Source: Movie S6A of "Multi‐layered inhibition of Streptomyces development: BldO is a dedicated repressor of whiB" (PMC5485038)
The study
The authors use Streptomyces venezuelae, a filamentous bacterium that can complete its spore-to-spore life cycle in liquid, to study how transcriptional regulators control development. They compare strains by time-lapse imaging in a microfluidic device.

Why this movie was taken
To follow a wild-type strain made to express whiB constitutively from the ermE* promoter. WhiB is a transcription factor that works with WhiA; both were already known to be needed for sporulation septation. The strain also carries FtsZ-YPet, a fluorescent cell-division protein, but this file is the DIC (transmitted light, greyscale) channel only, so no fluorescence is shown. Single panel. Spores were loaded into a B04A microfluidic plate with flowing DNB medium at 30 °C and left for 2 h before imaging (100x objective). The clock at bottom left is time since the first image, 00:00 to 19:00 (h:min). The frame count fits one image every 20 min throughout, as in the Methods; the movie legend instead says hourly for the first 8 h. Played at 5 frames per second. No scale bar in the frames.

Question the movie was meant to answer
How do growth and development proceed in this strain, with what timing, and in how much of the biomass?

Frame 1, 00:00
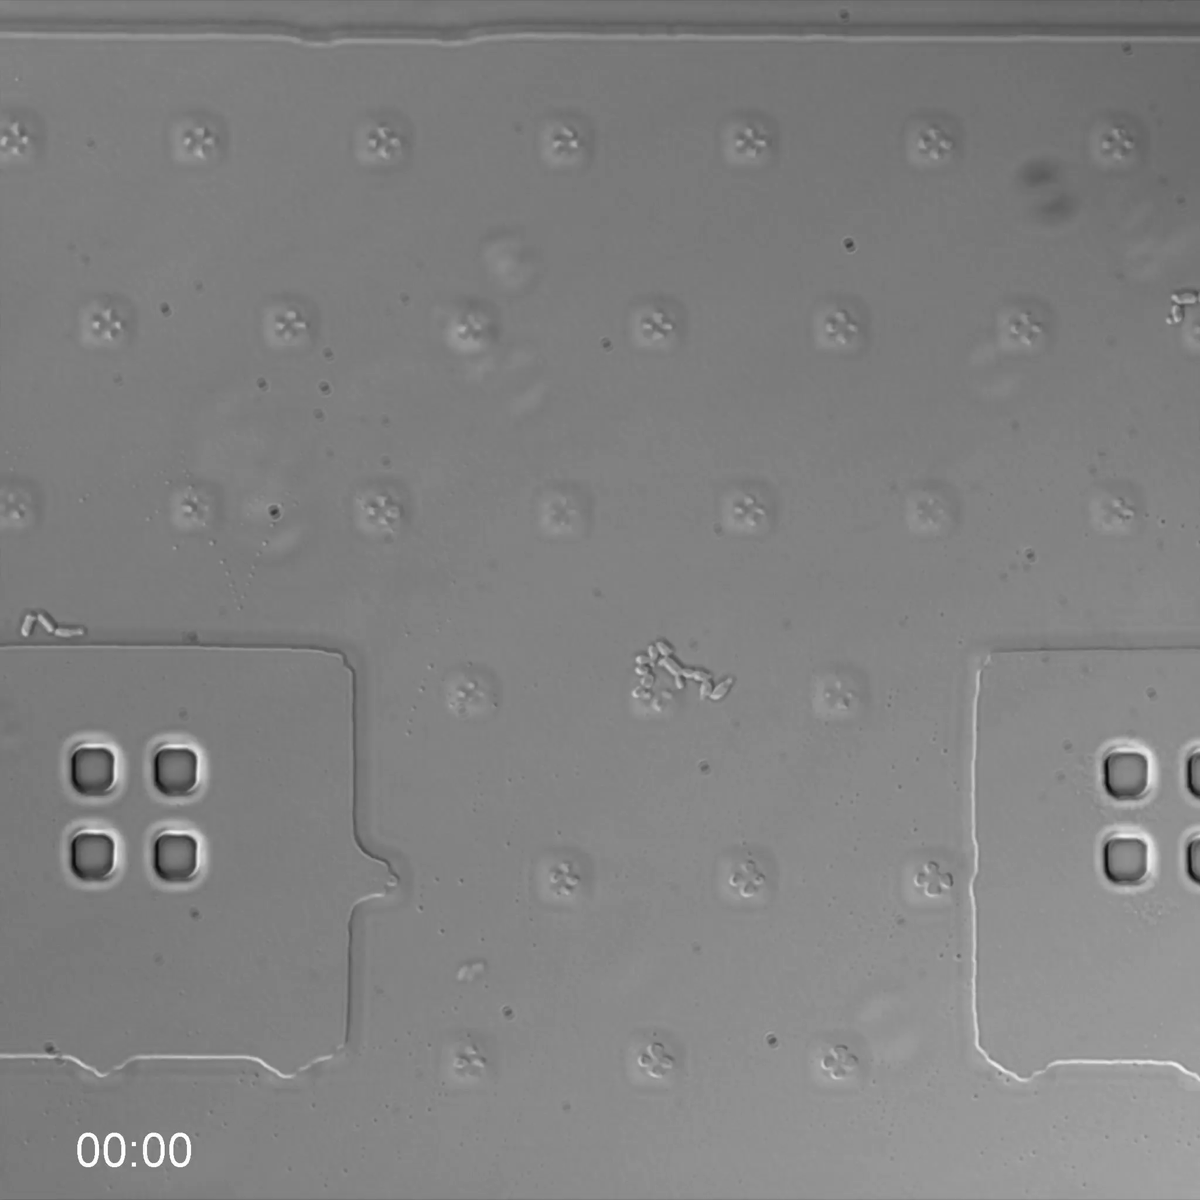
Streptomyces venezuelae grows as branching filaments, and here each filament would have to start from one of the few spores trapped in the flow chamber. A spore normally rehydrates, restarts metabolism and pushes out a germ tube. The hypha then extends at its tip, where the polarity protein DivIVA directs wall synthesis, and branches into a mycelium whose sparse cross-walls leave long multigenomic compartments. Later, in wild type, WhiA and WhiB together switch the program: growth stops, FtsZ assembles into ladders of rings, and sporulation septa cut hyphae into chains of spores. Here WhiB is made constitutively from ermE*, so the test is whether supplying it early changes when, or in how many hyphae, that switch occurs. WhiA is still under its own control, and FtsZ-YPet is not visible in this channel.

At present the inoculum is at or just before outgrowth. After 2 h in medium, a loose clump of ovoid to short rod-like cells sits between the two large pads, with a few more above the left pad and at the far right edge. None has a long germ tube. The longer rods may be spores beginning to elongate, or unseparated neighbours from a chain; later growth should tell.

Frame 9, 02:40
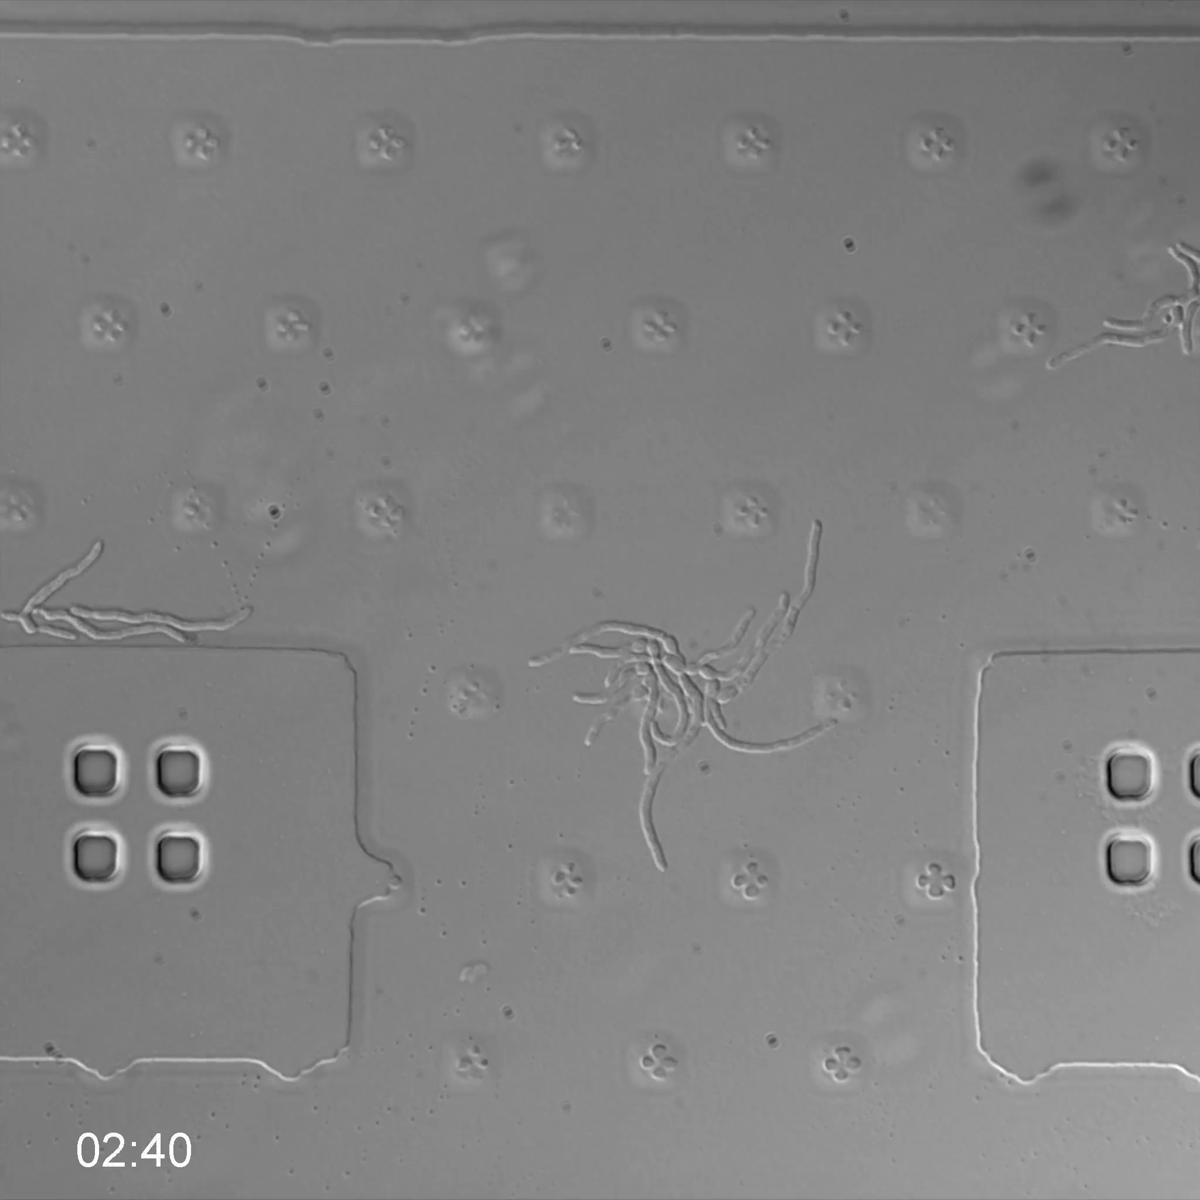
The spores have germinated and become vegetative hyphae, so constitutive WhiB has not blocked outgrowth or forced visible early sporulation. All three groups produced germ tubes. The first tubes in the central clump were already lengthening by 00:20, several were out by 00:40, and by 02:40 the longest filaments were many spore lengths long. The old cell bodies stay put at the centre while free ends advance outward, which fits tip growth, probably DivIVA-directed wall insertion at the apex. Reach increases most over the last hour, plausibly because a longer hypha supplies more wall precursor and protein to its tip. Lengths vary widely within the central clump, suggesting that neighbours germinated at different times or grew at different rates.

Rods above the left pad simply lengthened, favouring the earlier idea that at least some were already elongating. Hyphae remain smooth, with no regular constrictions, although FtsZ rings would be invisible here. Crowding makes true lateral branches hard to distinguish from separate germ tubes.

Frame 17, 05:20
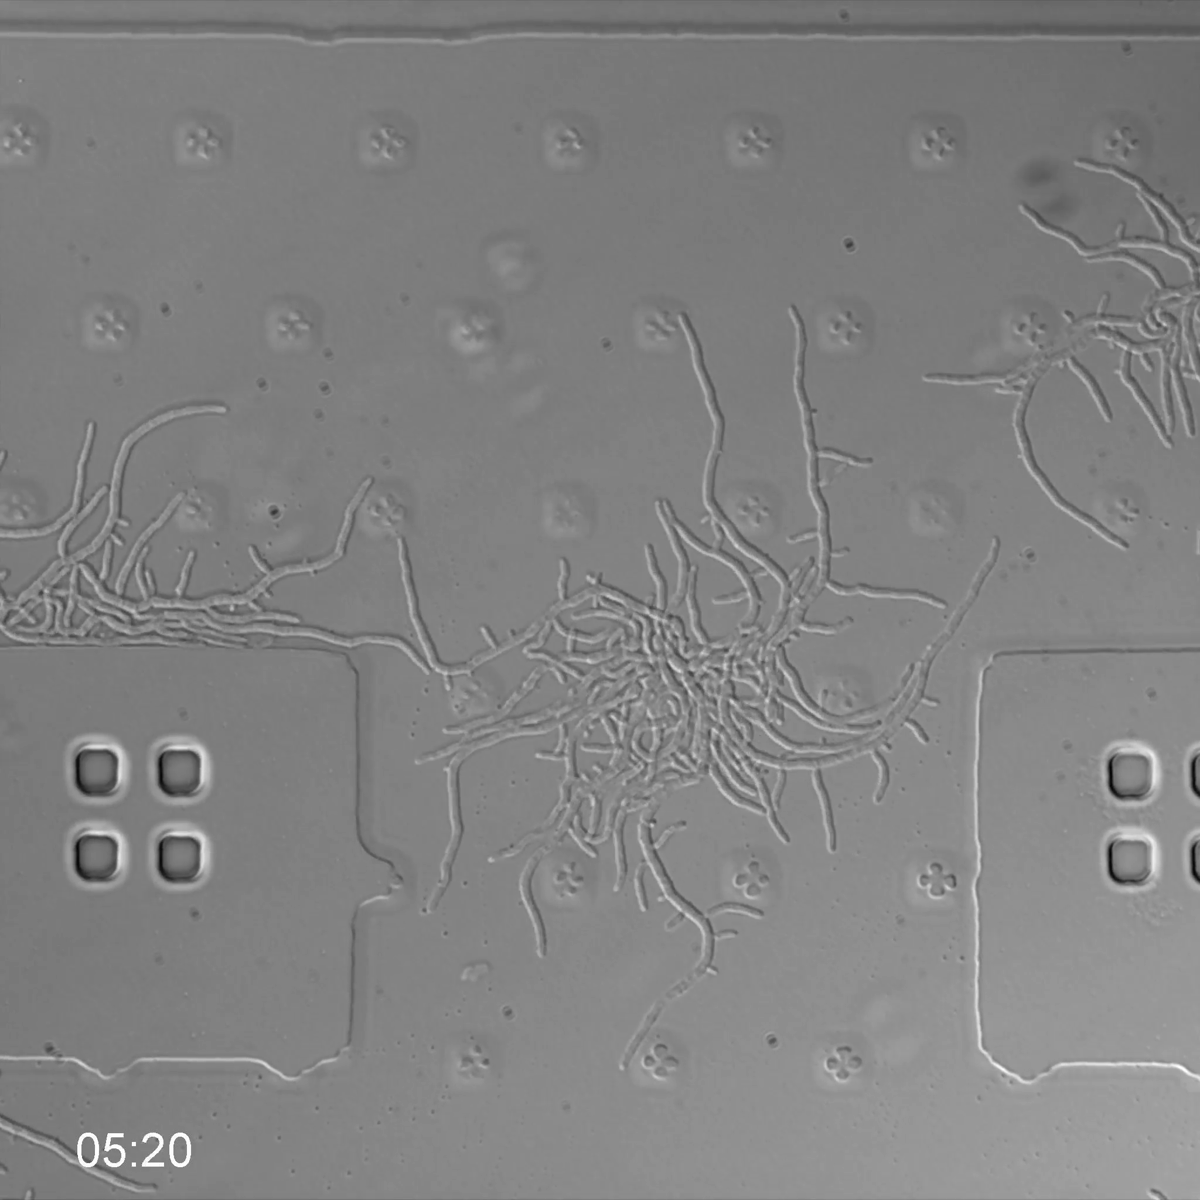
The young hyphae have moved from simple elongation to branching, so the colony now grows by adding tips as well as extending them. Unlike the earlier tangle, these are clear lateral branches. A first stub stands on the side of a left-colony hypha at 03:00, more follow at 03:20–03:40 in the left and central colonies, and the older ones lengthen into hyphae. The most distal stretch of most leading hyphae stays bare. In other Streptomyces work, DivIVA clusters break off from the tip complex, stay behind on the lateral wall and seed branches (PMC3297577), which probably applies here. Tips also differ in speed: of two long neighbours heading away from the pads, the initial leader slows while the other extends steadily and nearly catches up.

Filling of the clump's core fits near-exponential biomass gain under flowing medium. A hypha from the left colony meets the central one by 05:20, with no evidence of fusion. No spore-like constrictions are visible, but that does not mean the division programme is still off: in the paper's companion FtsZ-YPet channel of this same field, scattered single rings give way between about 04:40 and 05:20 to closely spaced ladders along many older hyphae. Constitutive WhiB is thus probably already working with WhiA while tips still grow and branch.

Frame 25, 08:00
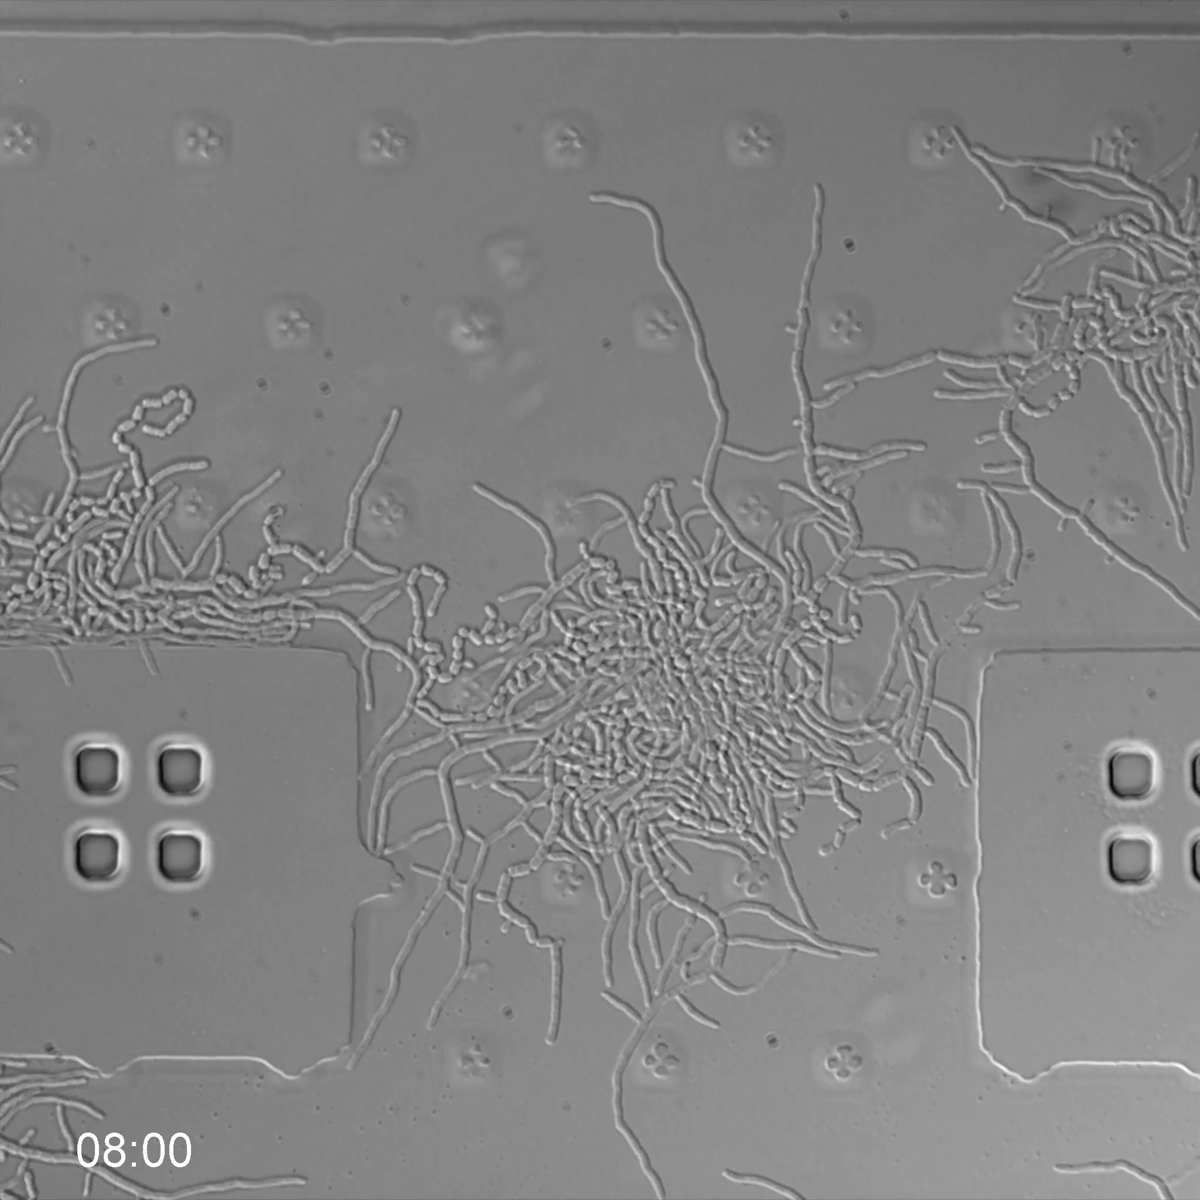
The mycelium has split into two fates: many hyphae are dividing into chains of short compartments while others keep growing as filaments. Most hyphae are still smooth at 07:00, though a few already bend sharply at joints; by 07:20 the arched left-colony hypha is angular, by 07:40 all three colonies contain beaded, kinked chains, and the central core is more widely segmented by 08:00. Established hyphae convert along their length: that arched hypha and the straight one beside the central clump both become crooked chains. This is FtsZ-driven sporulation septation rather than stress fragmentation: in the companion FtsZ-YPet channel the straight hypha carried a regular ladder by 06:00, about an hour and a half before it kinked. The kinks probably form as sister compartments split unevenly at shared walls.

The two long leaders still extend smoothly, so the switch is local, not a colony-wide arrest. Constitutive WhiB therefore does not act at once everywhere; the activity of WhiA, or another input, may set where it works. Timing looks precocious. In the paper's wild-type movie, ladders first appear at about 14:00–15:00, some ten hours after germ tubes, against about five hours here, though that field was far more sparsely seeded. Spore maturation is not yet shown.

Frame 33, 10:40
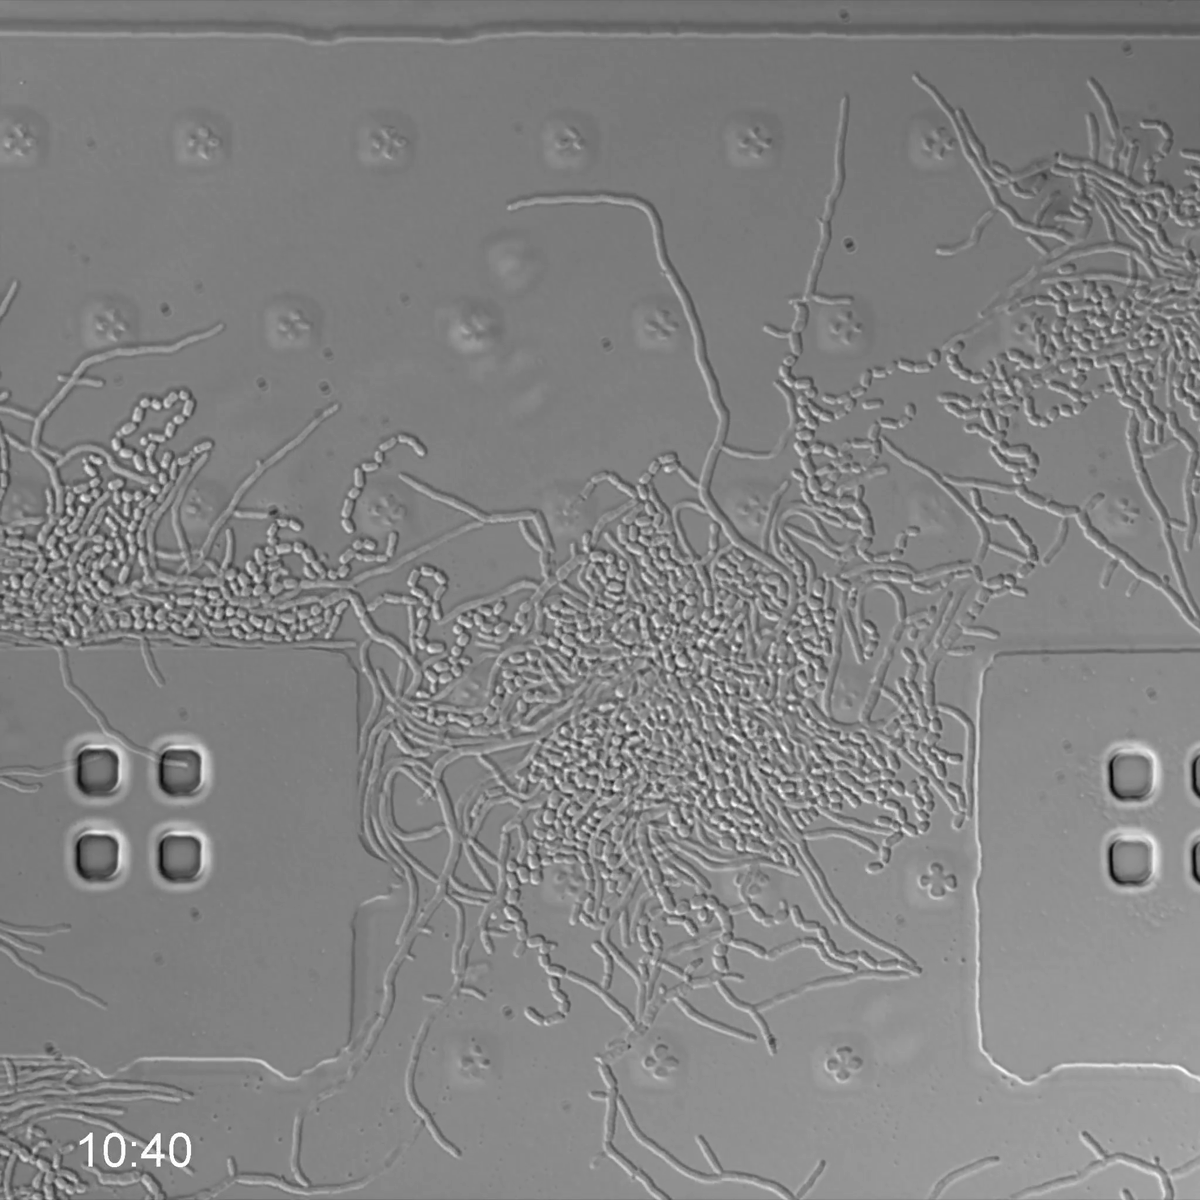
Sporulation is spreading through most of the older mycelium and the first chains are rounding up, while a minority of hyphae keep growing. By 10:40 much of the left colony and the central core is packed with short ovoid compartments. The looped chain in the left colony has barely changed length since 08:00 while its compartments became rounder and more sharply pinched, so growth there has stopped. Such regular units again point to FtsZ-driven sporulation septation; wall thickening and spore dormancy cannot be judged here.

The right-hand leader shows how local the decision is: its older stretch turns into a beaded chain from about 09:00, yet its tip still advances and side branches appear. Fate can therefore differ within one filament, perhaps between compartments isolated by vegetative cross-walls. The other, bent leader stays smooth but its tip slows steadily, covering in the last hour less than half of what it covered in the first. Its companion FtsZ-YPet signal shows only a few widely spaced rings, so it is losing polar growth without having entered sporulation. Constitutive WhiB thus still leaves some cells vegetative, possibly those with little active WhiA. A faint, granular stretch in a hypha below the core looks like local lysis but carries a bright FtsZ ladder, so it is dividing.

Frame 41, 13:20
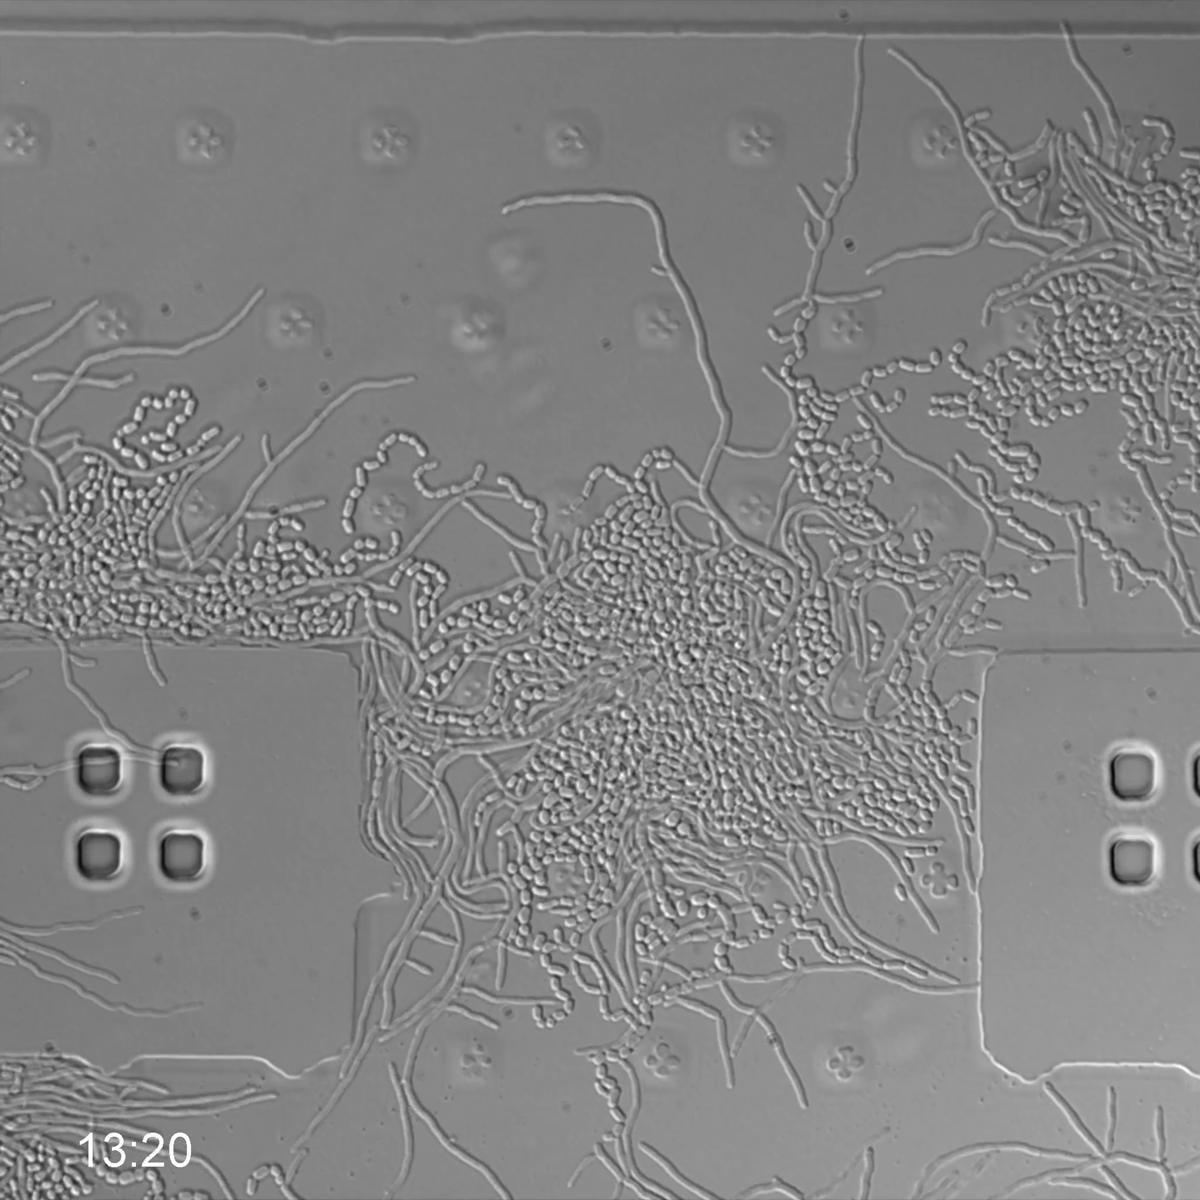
Sporulation is now maturing in the older mycelium, while a persistent minority of hyphae keep growing. Rod-like compartments at the core's right-hand edge become shorter, plumper ovoids, and hyphae in the fan below the core that were only jointed at 10:40 now form pinched chains. Conversion is therefore staggered, probably because hyphae laid down later reach a permissive state later. Rounding after septation presumably reflects wall remodelling.

The bent leader fits neither fate: its tip stops by about 11:40, yet it remains smooth and bears one lateral bud that appears as the tip stalls and then stays a stub. The companion FtsZ-YPet channel still shows only sparse single rings along it and no ladder, so tip arrest here is not hidden sporulation septation. In other work, WhiA directly represses *filP*, which encodes part of the tip-growth machinery (PMC3781837), so arrest and division may be partly separable outputs; failing health of this one hypha would look the same.

Hyphae from the left and right colonies still lengthen and branch, and the right-hand leader reaches the chamber edge. Growth so near the spores argues against general starvation.

